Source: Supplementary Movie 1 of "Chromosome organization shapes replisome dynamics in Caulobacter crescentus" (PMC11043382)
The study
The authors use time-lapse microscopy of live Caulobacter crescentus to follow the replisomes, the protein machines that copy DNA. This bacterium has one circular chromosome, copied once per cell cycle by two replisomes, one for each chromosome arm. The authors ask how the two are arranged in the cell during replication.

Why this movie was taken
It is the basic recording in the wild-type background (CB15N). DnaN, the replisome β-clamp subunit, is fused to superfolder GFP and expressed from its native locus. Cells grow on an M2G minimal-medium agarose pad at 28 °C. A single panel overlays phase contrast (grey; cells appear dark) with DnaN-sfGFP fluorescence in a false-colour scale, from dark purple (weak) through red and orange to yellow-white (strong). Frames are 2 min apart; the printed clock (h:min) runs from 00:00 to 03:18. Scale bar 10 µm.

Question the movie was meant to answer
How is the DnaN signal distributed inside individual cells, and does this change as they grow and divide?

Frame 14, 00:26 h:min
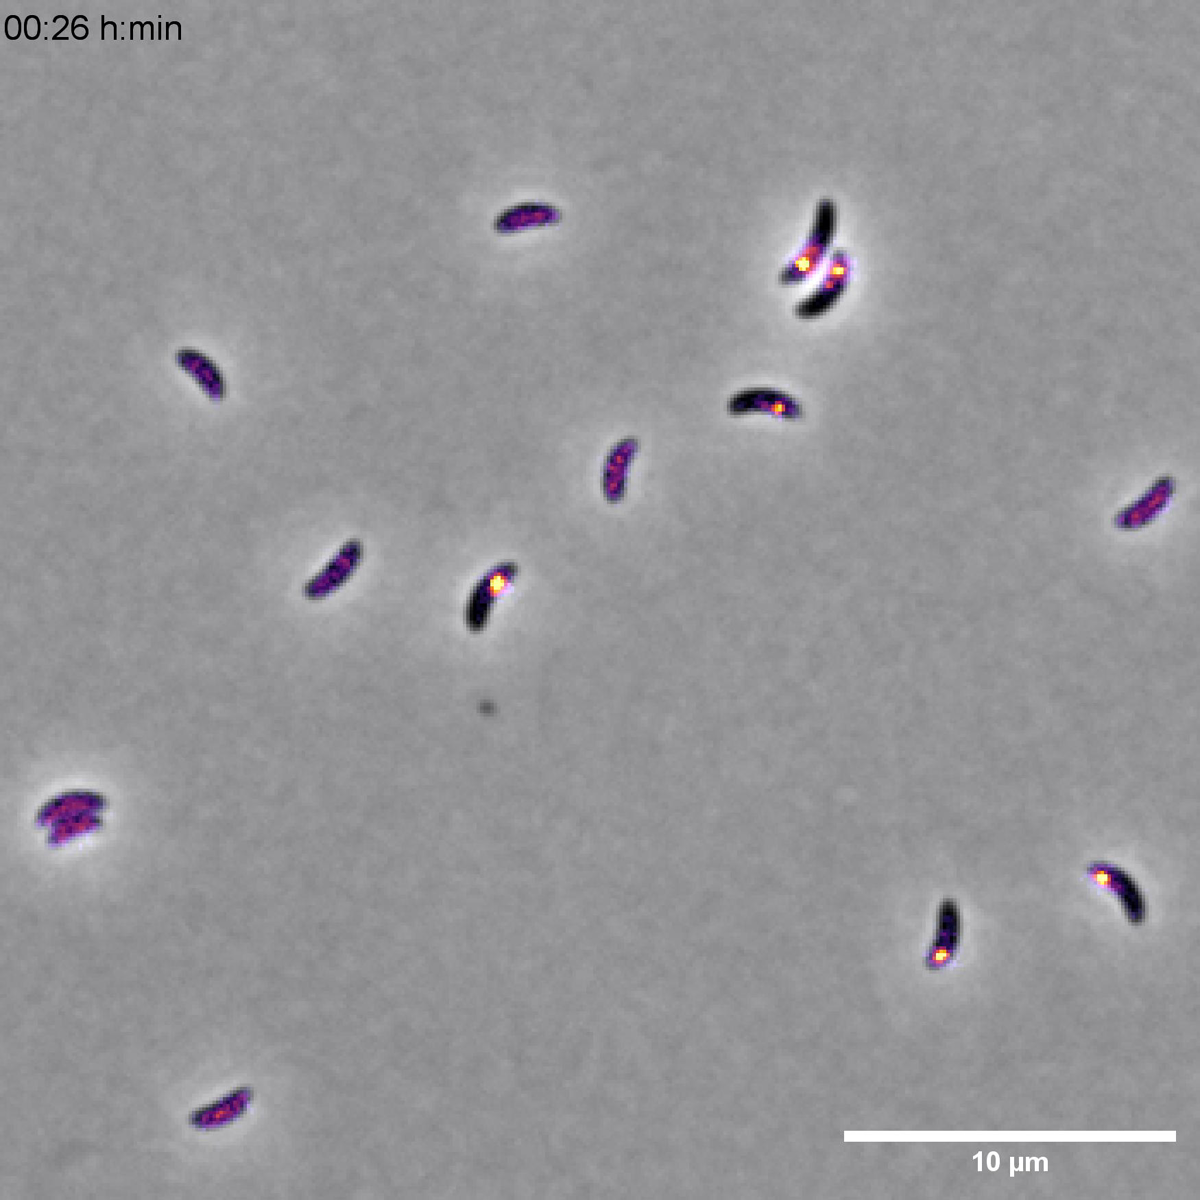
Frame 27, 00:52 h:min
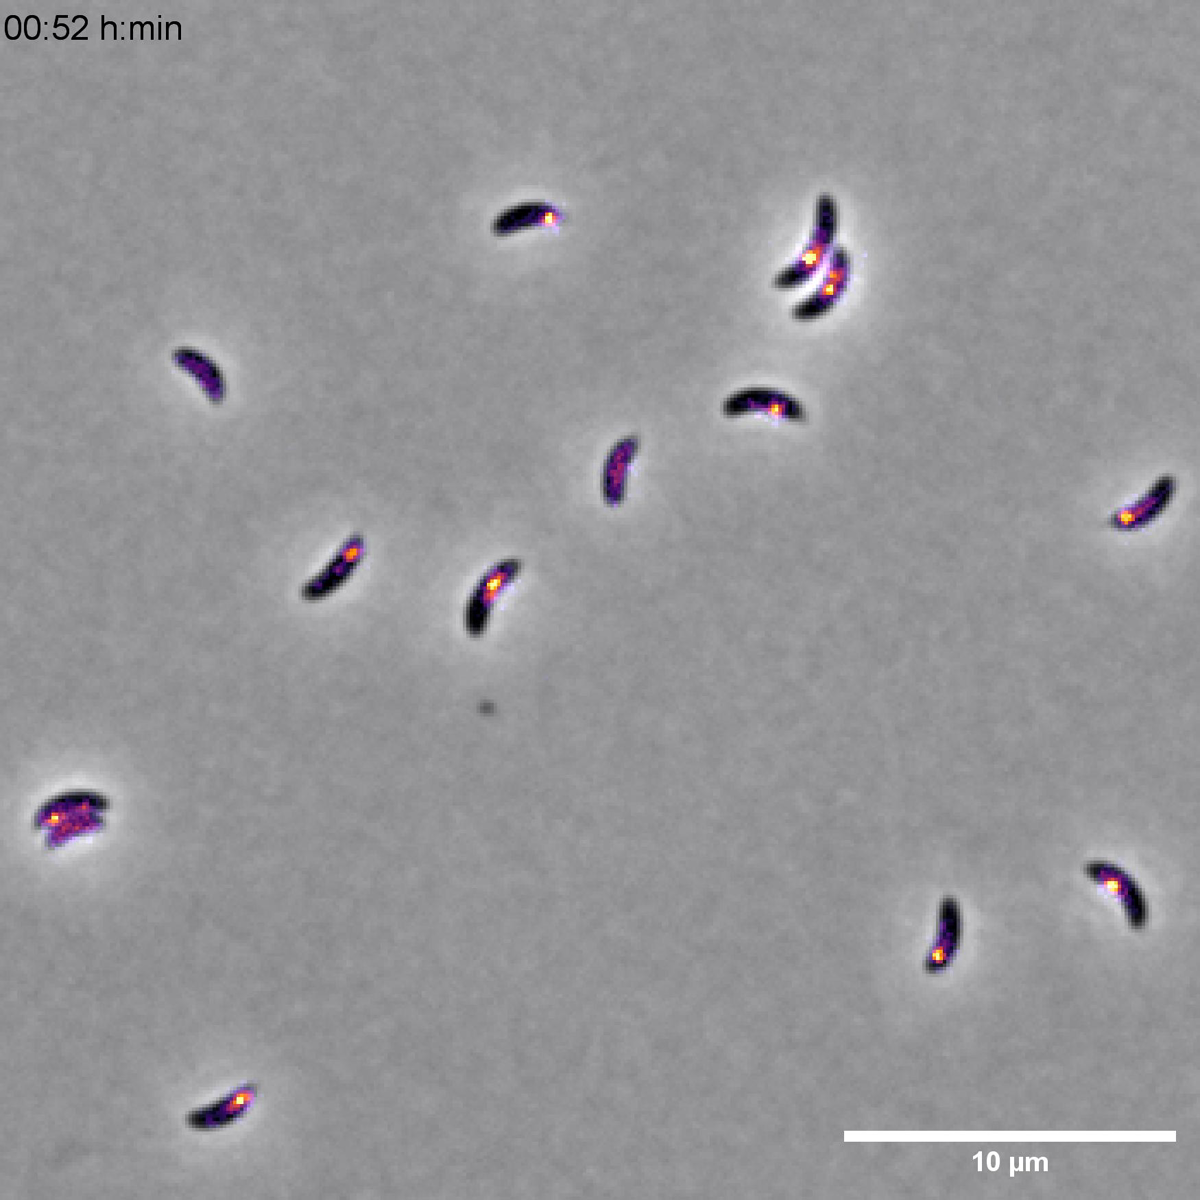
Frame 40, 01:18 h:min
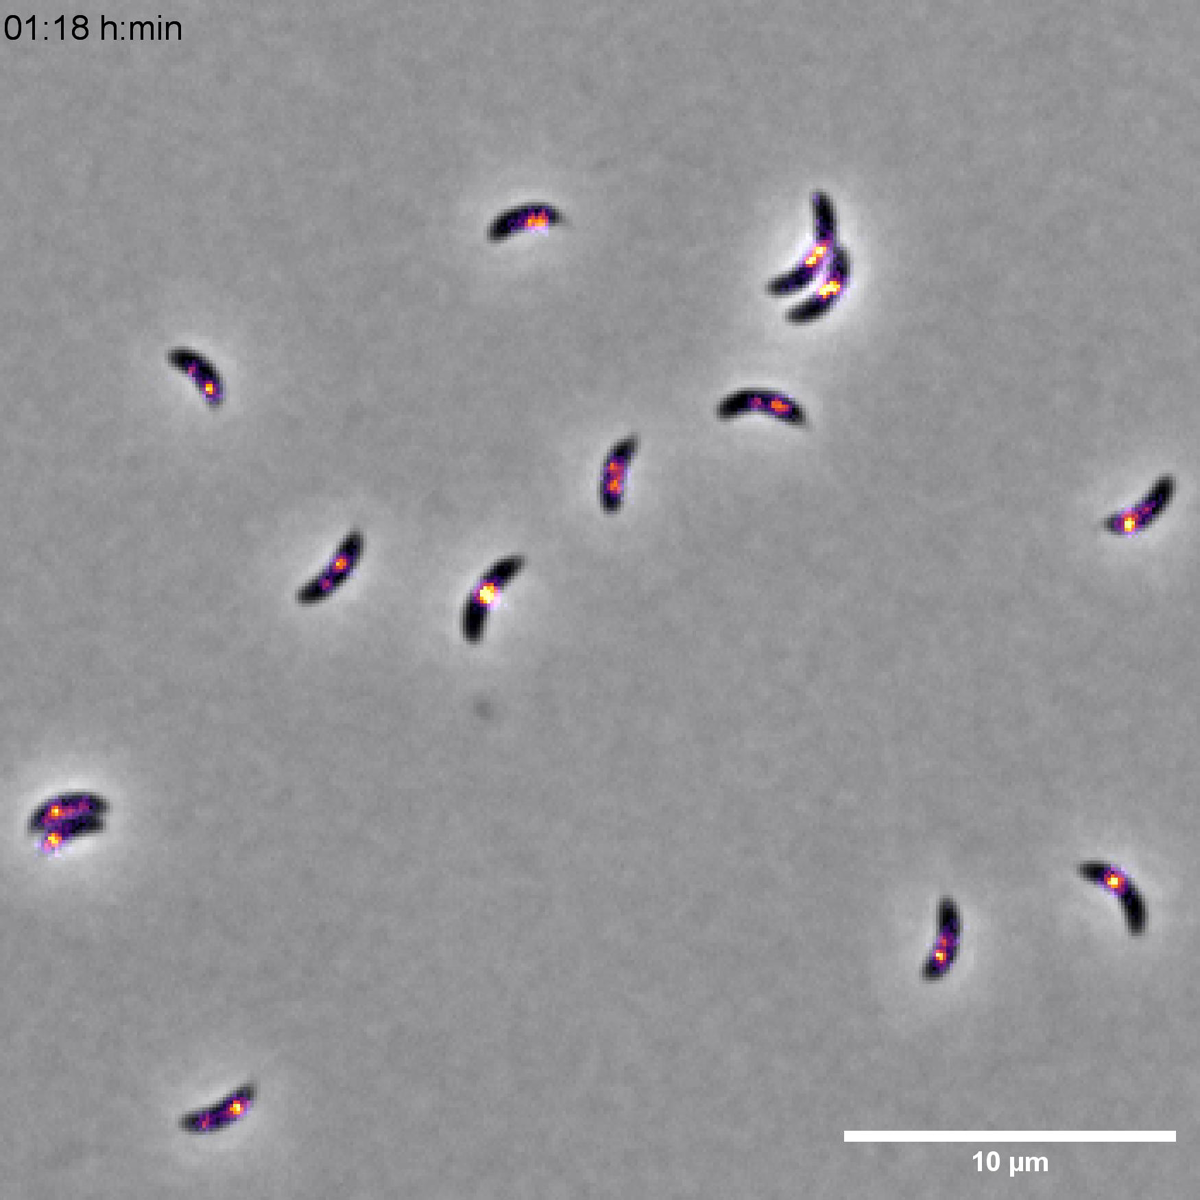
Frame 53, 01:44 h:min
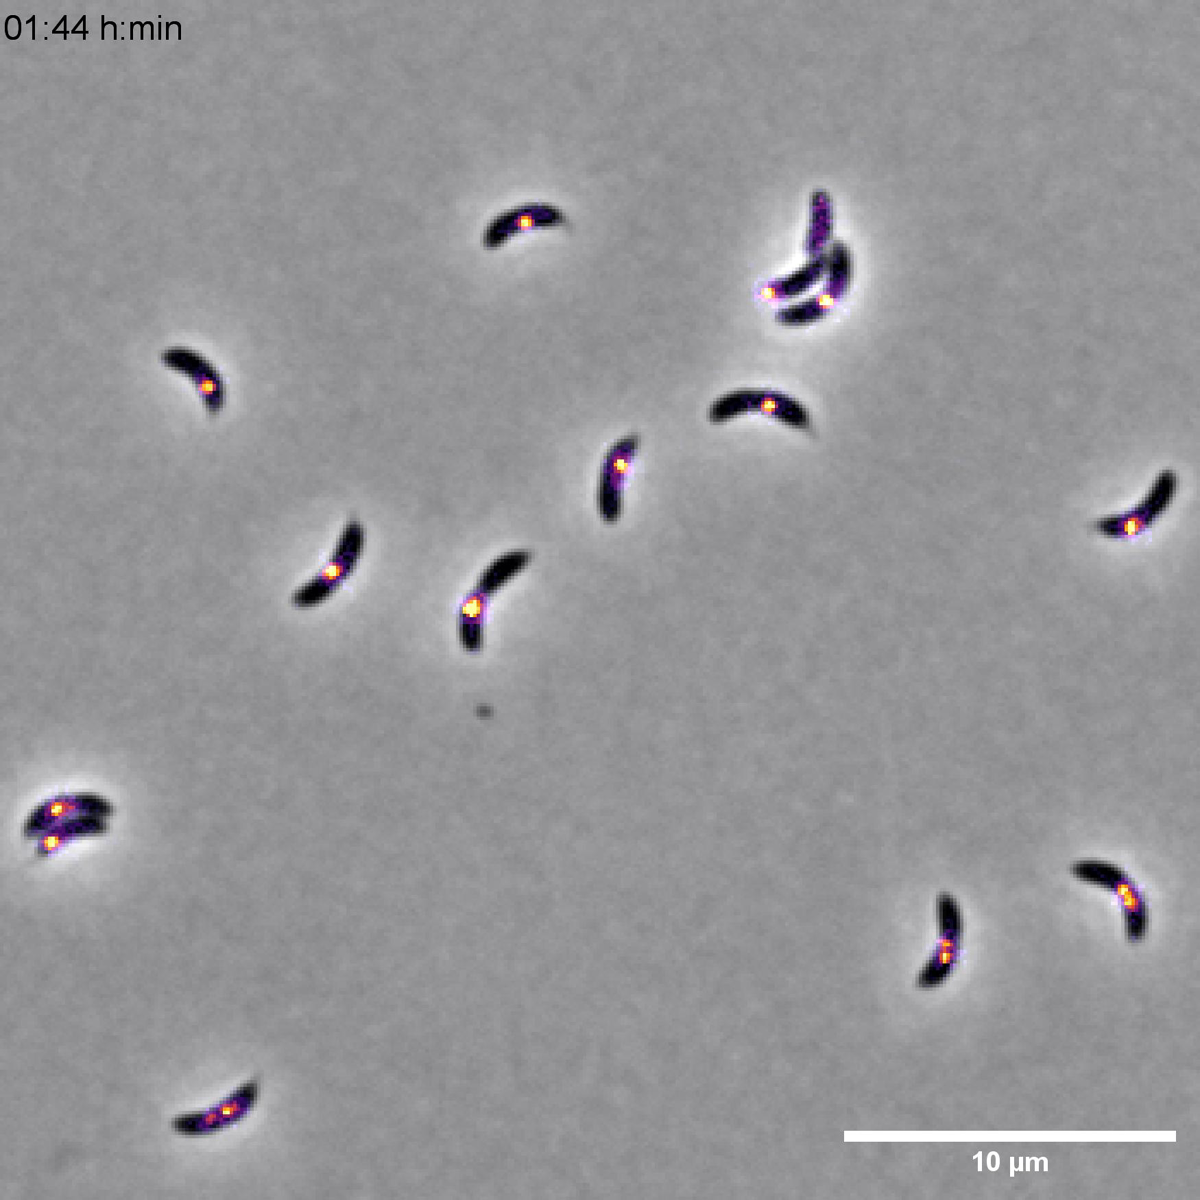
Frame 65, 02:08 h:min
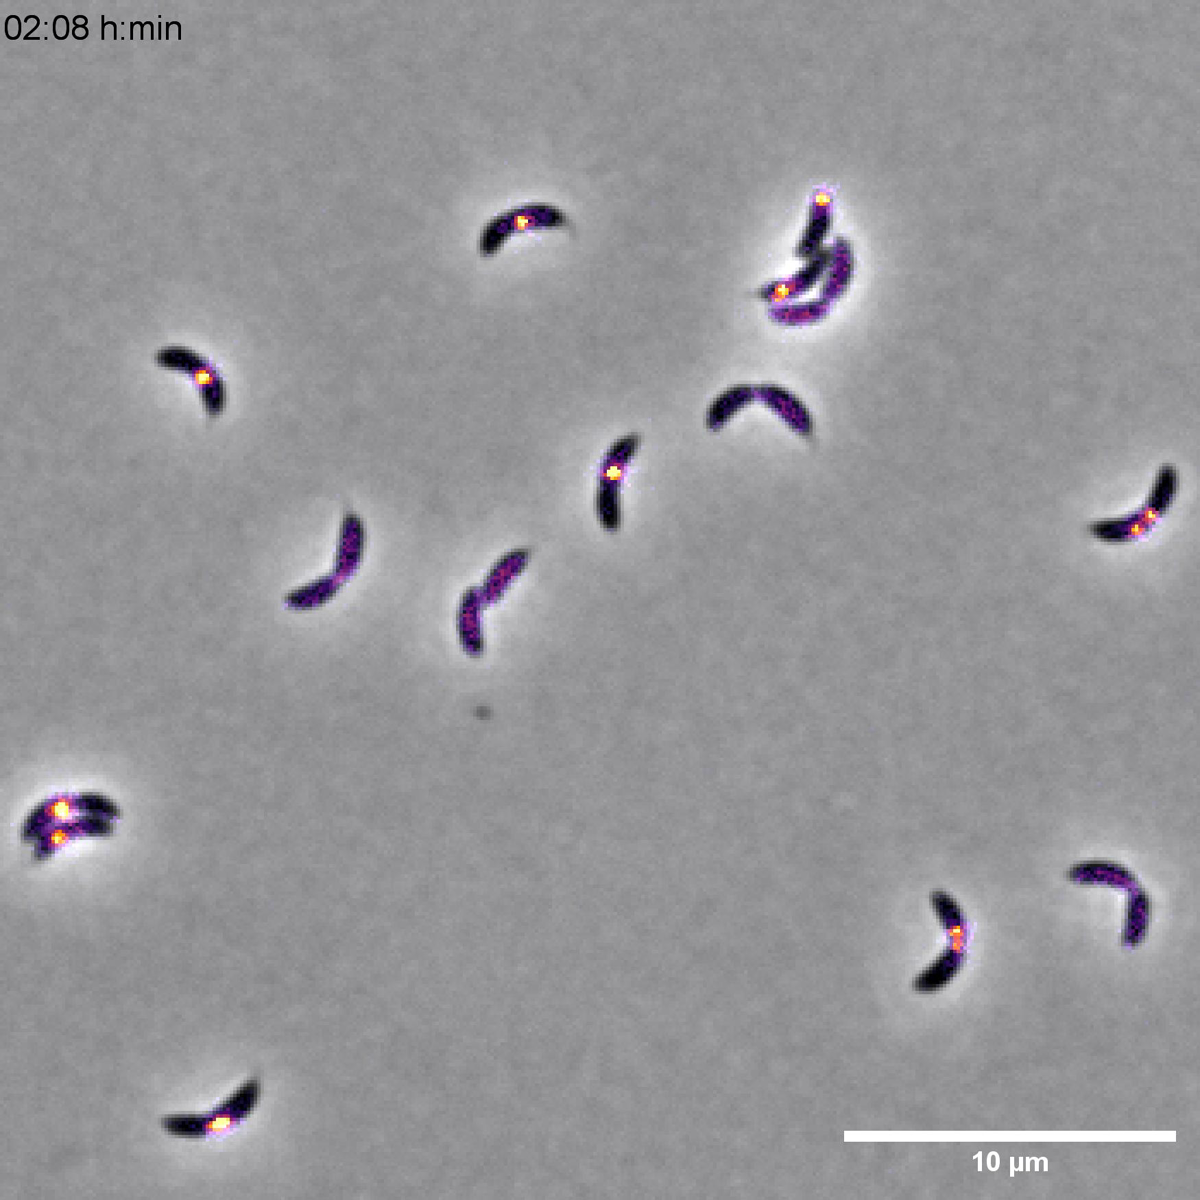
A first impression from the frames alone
Cells that start replication later seem to finish it faster. Pairing the start and dispersal times logged in the notes shows a trend the notes did not state. Cells that formed a focus at 00:02-00:12 kept it for roughly 98-126 min (lower-right curved about 118, lower-right-central about 126, horizontal about 109, lower cell of the upper-right pair about 100). Cells that started at 00:30-00:48 kept it for about 94-104 min. The three last starters kept it for about 90 (upper-left), 96 (lower far-left) and 78 min (central). The probable second round in the upper-right cluster also took just under 80 min. These intervals are seen in the frames; the cause is inference. A longer G1 may build up nucleotides, replisome parts or cell size so that forks run faster. Alternatively, all cells may speed up as they recover from synchronization and adapt to the pad. A third possibility is that clamp unloading follows a division-linked clock and not fork arrival alone. There are only 13 cells and each time is uncertain by 2-4 min.

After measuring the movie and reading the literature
Cells starting replication later may finish faster
In this one movie, bacteria that began copying their DNA later kept the copying machinery assembled for less time (13 cells), but the pattern repeats clearly in only one of five other movies and its cause was not tested.

Three tests that would settle this could not be run: fork speed, the true G1 length of founders, and a joint fit of clock time, G1 and size. What follows is a confirmed correlation without a shown cause.

Caulobacter copies its chromosome once per cycle, and a DnaN focus marks the copying period. The first reader noticed that founders forming a focus later kept it for less time. In the pixels this holds for the 13 founders measured. Foci switch on and off sharply, nearly independent of threshold, with crowded cells read by eye. All 5 cells starting by 12 min took 99-124 min; all 3 starting after 55 min took 78-96. Rho is -0.75, slope -0.33, permutation p 0.003, and it survives plausible timing error, although a shuffled null reaches slopes of -0.28.

It repeats clearly in 1 of 5 other movies, rsaA+ (n=10). In delta-rsaA the slope rests on two early cells, and cells starting after 40 min show none. Delta-smc has 4 founders and no significant trend; SSB has 2 complete founders; flip1-5 was not measured.

I favour, at about 40%, slower copying early in the recording as cells acclimate. The main movie's only complete second round had a short G1 and was short, 78-80 min, as clock time predicts, but a round longer than 96 min could not have been seen complete. Growth rose over time in 9 of 10 main cells (p 0.08) and 8 of 8 delta-rsaA cells. Five of 7 SSB founders already replicating at frame 1 needed at least 114-126 min, a group biased to long durations. Against it, four delta-smc second rounds lengthen with clock time (about 78, 82, 94, 90 min), and the main-movie trend persists after 40 min while delta-rsaA is flat.

The G1 version also does poorly: those four rounds do not shorten with longer G1. Size at initiation correlates with duration (rho -0.85) but is collinear with start. A division clock looks unlikely: the 2 last starters dispersed after compartmentalisation, each into one daughter, though one early cell was ambiguous. Synchronization is not mentioned in the Methods passages read.

The paper normalises duration away. I found no start-duration relation in Figs 1 and 6 or the text read; Figs 2-5 and 7, supplementary images and deposited tables were not opened. Nearest opened paper is PMC8555983, the same measurement in E. coli without this comparison in the passages read. The deposited timings should be regressed before more is claimed.

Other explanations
1. Longer G1 or larger size at initiation gives faster copying (about 23%). For: duration vs area at initiation rho -0.85, p 0.002, n=10; one cell of those had a failed area trace. Against: size is collinear with start time; the short-G1 main second round was short (1 of 1); in delta-smc the four second rounds with G1 of roughly 12, 28-45, 46 and 66 min took about 78, 82, 94 and 90 min, i.e. longer G1 did not shorten copying. A size-only version is not excluded.
2. Sampling noise, one-field effect or shared start term (about 25%). For: 13 cells, one field, found post hoc; clean repeat in only 1 of 5 movies; null slope range reaches -0.28. Against: permutation p 0.003, same sign in the founders of all three other DnaN sets.
3. Division-linked clamp unloading (about 7%). Against: in 2 of 2 last starters (centre, lower far-left) the cell was compartmentalised before dispersal and the clamp signal filled only one daughter, whereas the lower upper-right cell dispersed into both halves. Not clean: the early-starting lower-right-central cell also ended with more signal in one half.
4. Display or detection artefact (about 5%). Total signal rises late, but the steps are threshold-insensitive.
5. Recovery from synchronization: Methods passages read describe exponential cultures spotted on pads and no synchronization for these movies, though nearly all founders here are small and non-replicating at frame 1.

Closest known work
PMC11043382 (source, opened): same strain and focus lifetimes; reports a duration distribution, not its relation to start time.
PMC8555983 (opened, keyword passages): E. coli single-cell YPet-DnaN timing of C, D and initiation intervals (mean C 51 min), and notes DnaN stays bound about 5 min after termination. Same measurement; the passages read do not relate C to start time or time since mounting. This is the nearest opened paper; what would be left as new is only the start-duration relation in Caulobacter, in one WT field.
Seen as search abstracts only: PMC6890467 (E. coli double adder), PMC5338351 (mycobacteria), PMC12186491 (Caulobacter dNTP pools), PMC10141973 (review of B, C and D). That replication lengthens at slow growth is established background.

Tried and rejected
Reading the lower far-left end as frame 76 was wrong; a focus persists to 86, which weakened the slope from -0.42 to -0.33. Duration against frame-1 area (rho 0.37, p 0.29) or growth rate (0.18, p 0.61): no relation. First area series was contaminated by bright foci in several cells and redone; rsaA+ growth remained unusable. A kymograph run hit the memory limit and was redone. flip1-5 not measured because foci are diffuse. A literature search for pad adaptation of the C period found nothing relevant. My first draft cited only the two delta-smc second rounds that favoured acclimation; the other two go against it and are now included.

